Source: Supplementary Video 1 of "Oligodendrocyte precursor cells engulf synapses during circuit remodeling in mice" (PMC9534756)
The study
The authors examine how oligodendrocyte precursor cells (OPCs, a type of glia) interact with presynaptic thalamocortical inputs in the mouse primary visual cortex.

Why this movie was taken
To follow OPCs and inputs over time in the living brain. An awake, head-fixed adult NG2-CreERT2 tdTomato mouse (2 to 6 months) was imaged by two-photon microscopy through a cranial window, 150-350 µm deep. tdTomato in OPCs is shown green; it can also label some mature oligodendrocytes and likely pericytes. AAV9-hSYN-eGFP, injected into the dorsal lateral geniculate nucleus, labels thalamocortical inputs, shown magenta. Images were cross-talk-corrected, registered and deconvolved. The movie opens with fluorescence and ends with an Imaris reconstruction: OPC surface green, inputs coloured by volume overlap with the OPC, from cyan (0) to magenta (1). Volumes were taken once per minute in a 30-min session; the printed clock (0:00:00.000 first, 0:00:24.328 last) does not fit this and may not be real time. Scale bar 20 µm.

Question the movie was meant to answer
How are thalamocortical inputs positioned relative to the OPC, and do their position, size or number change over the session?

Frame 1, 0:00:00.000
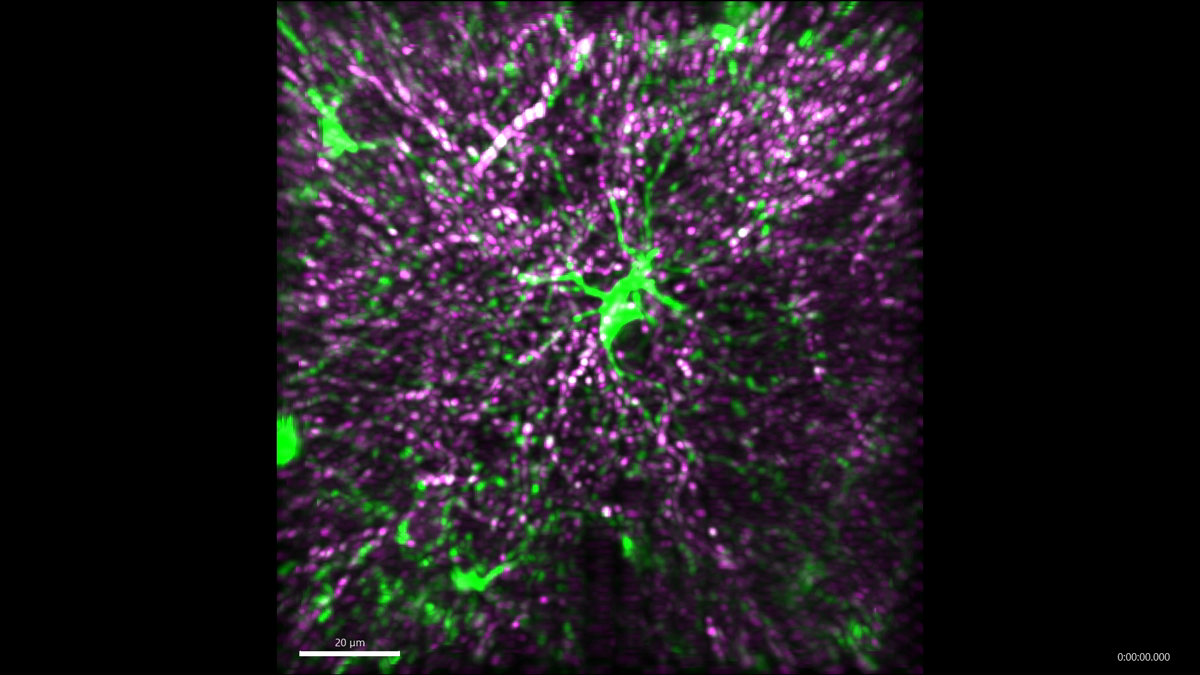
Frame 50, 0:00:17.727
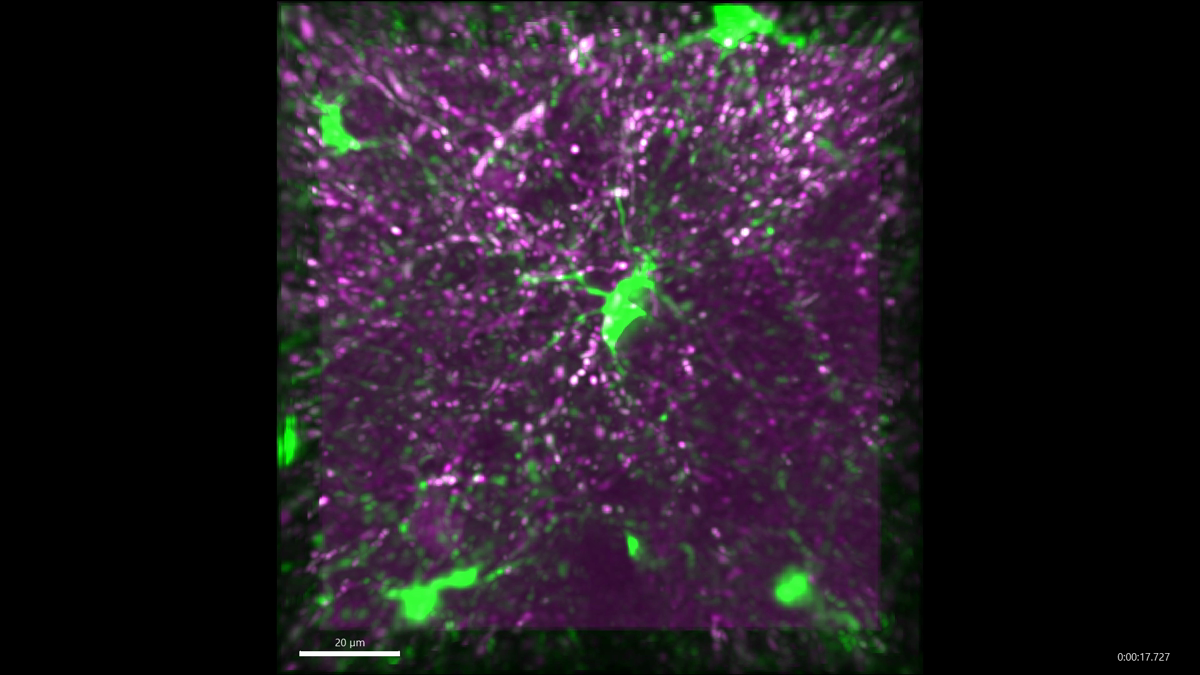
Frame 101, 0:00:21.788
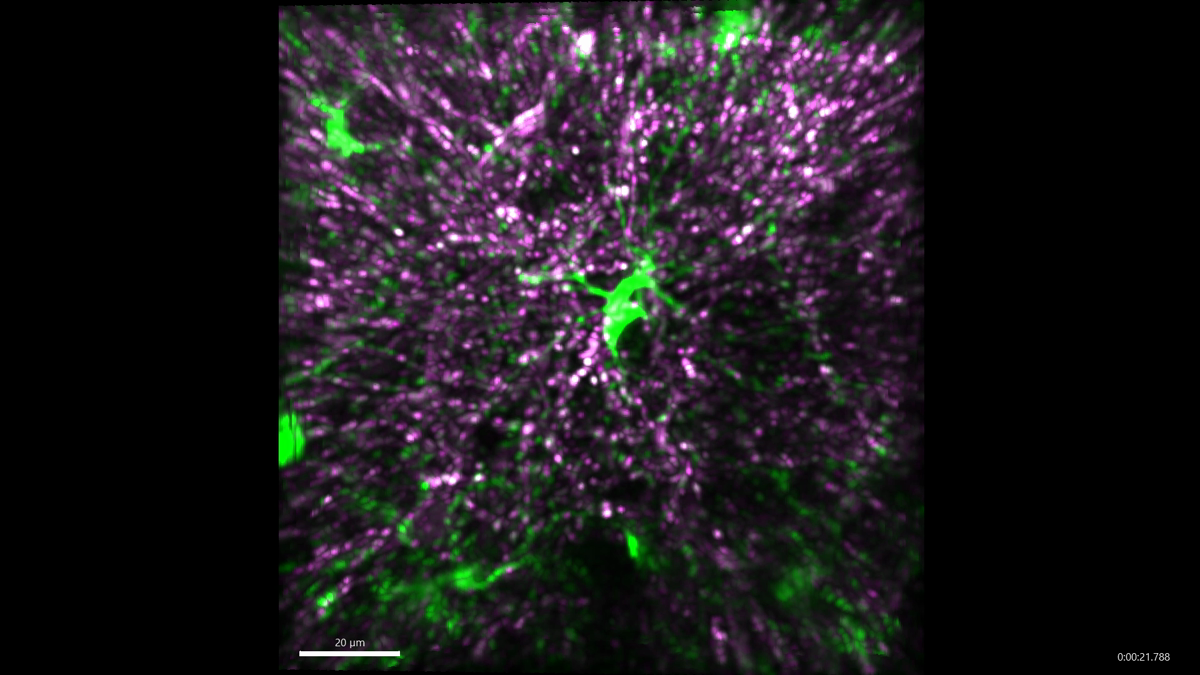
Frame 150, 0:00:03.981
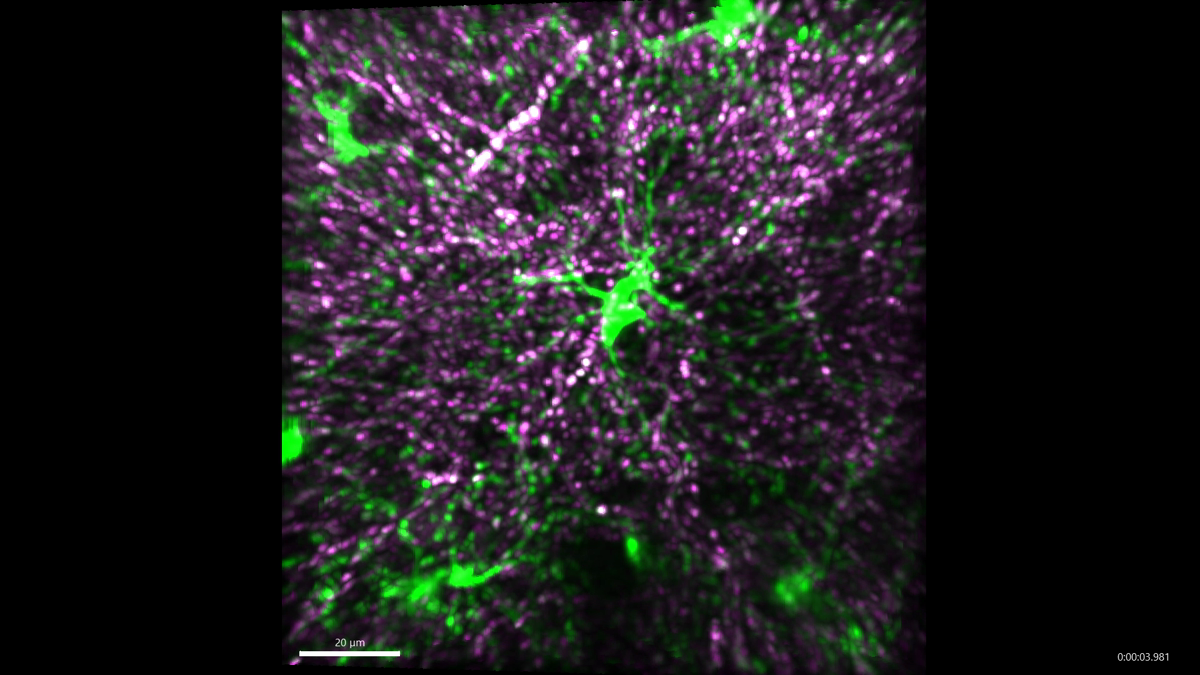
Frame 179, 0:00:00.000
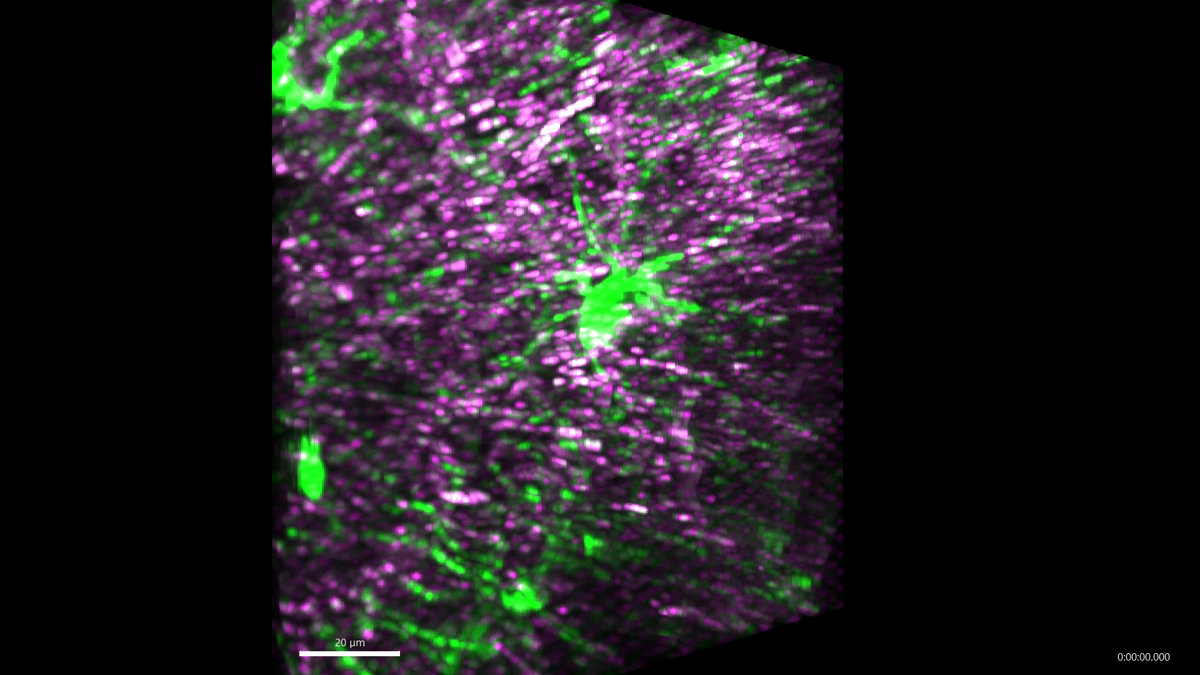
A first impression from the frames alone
Pale eGFP signal and high-overlap inputs stay together in one thick side branch through the session. Seen: the branch looks pale from overlapping eGFP in the fluorescence volumes. High-overlap inputs about 2 µm long recur at the matching places at 0:00:00.254, 0:00:04.207, near 0:00:12, near 0:00:16, 0:00:20.017 and 0:00:24.328, and are reduced near 0:00:08. Unlike the bead chain below the soma, they do not switch to near zero in most valid samples. Inference: this could be retained axonal cargo held in a process, or boutons pressed against it. Processes, not just the soma, may store taken-up material. The alternative is that a thick, bright branch encloses more volume and fades last.

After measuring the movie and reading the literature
Presynaptic signal stays in one OPC branch
In one glial precursor cell, two spots of labelled axon-terminal signal score as lying inside a thick branch in 23 of 27 usable one-minute samples each, but the images cannot tell swallowed cargo from terminals lying against the branch, and the source paper already reports stable swallowed inputs.

The deciding tests could not be run: the movie gives only rendered projections, so inputs could not be rescored in 3D with shifts or eroded surfaces, and there is no lysosome stain or EM. Whether anything is inside the membrane is untested.

What is seen is real but narrow. In one branch of one cell, the tip and an elongated mid-branch spot each score as high overlap in 23 of 27 usable time points, and one or the other in 25, against 7 for the bead chain below the soma. The signal drops around T6-T10 and at T14. T19 and T23 have no OPC surface, so their colours mean nothing. The branch is not unique: three spots in or near the soma last as well (24, 21 and 20 of 27), other branch spots do not (16, 8, 4), and branch against rest gives p 0.09.

The pale look is a modest excess of eGFP. The distal branch exceeds randomly placed copies at p about 0.04; stricter versions give 0.02 to 0.33. The proximal stretch, as bright in tdTomato, is dark in eGFP, so tdTomato leak is excluded.

Boutons against the branch are the likelier reading. Branch beads are found again about as often as equally bright neuropil beads. Motion does not separate the two readings. Objects are blurred to about 3 um in depth, while the branch is mostly 1.4-2.4 um wide. The eGFP row lies to one side of the branch axis and appears to go on past its bend, though only in projection. The mid-branch spot has no more tdTomato-channel signal than far beads of equal eGFP, so leak may contribute there. The tip goes against this: its tdTomato is far above that level, and cargo remains possible.

The chain loses overlap as the OPC surface near it comes and goes. But across all 24 spots persistence does not follow local OPC surface (rho 0.05), so 'thick branches fade last' is not a general rule here.

The paper states that internalised inputs stay small and relatively stable, and draws Fig. 1k from this movie, with this branch visible but unmarked. Extended Data Fig. 9 places loci about 15-19 um from the soma, and Fig. 2 shows phagosomal markers in processes. EM of mouse visual cortex found phagolysosomes enriched near OPC process tips. What is left is a description of one branch. Video 2 is one volume and cannot test persistence.

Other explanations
1. Retained internal cargo in the process (about 30%). For: tip eGFP sits in genuine tdTomato; modest enrichment; EM finds phagolysosomes near OPC process tips. Against: stability and motion match neuropil; z-blur; no lysosome marker. 
2. eGFP leaking into the tdTomato channel inflates the OPC surface around bright beads (about 15% as main cause; could contribute at C). For: far from the cell the channels correlate 0.48-0.67 at zero shift, about 0 by 9 px; far beads have G/R about 0.5. Projection, display or real contact could also give this. Against: the tip is well above this level.
3. Thick branch fades last (first reader's alternative): partly supported as the reason for the contrast with the chain, whose spots have little OPC surface around them (7-21 px v 45-49). Against it as a rule: over all 24 spots, persistence does not follow local OPC surface (rho 0.05, p 0.81), and it does not explain the eGFP excess.
4. tdTomato leaking into eGFP: rejected by the dark proximal stretch.

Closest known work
PMC9534756 (source, opened): stable internalised inputs over 30 min, and engulfment loci across the arbor. Left over: following this one branch minute by minute and testing it against shifted positions, which is a description, not a new biological finding.
PMC9889886 (opened at passages): EM of mouse visual cortex; phagosomes and phagolysosomes with axon fragments inside OPC processes, 'particularly enriched at near the tips of processes'. Same idea of cargo in processes; fixed tissue, P36/P54, no time course.
PMC9582219 and PMC11385347 (not opened, search results only): highlight of the source paper; review of OPCs in synapse plasticity.

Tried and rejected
- First shift test used a threshold mask and excluded green regions, which biases towards significance; with a geometric mask p rose from 0.00 to about 0.04, and the per-volume version gave 0.02-0.08.
- Is the branch more persistent than the rest of the cell? Not shown: p 0.09, and three soma-area spots are equally persistent.
- Does cargo move with the branch or with nearby axons? All windows move together: residual s.d. of branch eGFP v branch tdTomato 0.28/0.45 px (y/x), v neuropil above 0.28/0.38, below 0.31/0.28. No discrimination. An earlier attempt crashed.
- Rotation frames to place C and the bead row in depth: too crowded and blurred.
- The 3.8 um branch width at x=545 was discounted; a neighbouring process probably joins the profile.

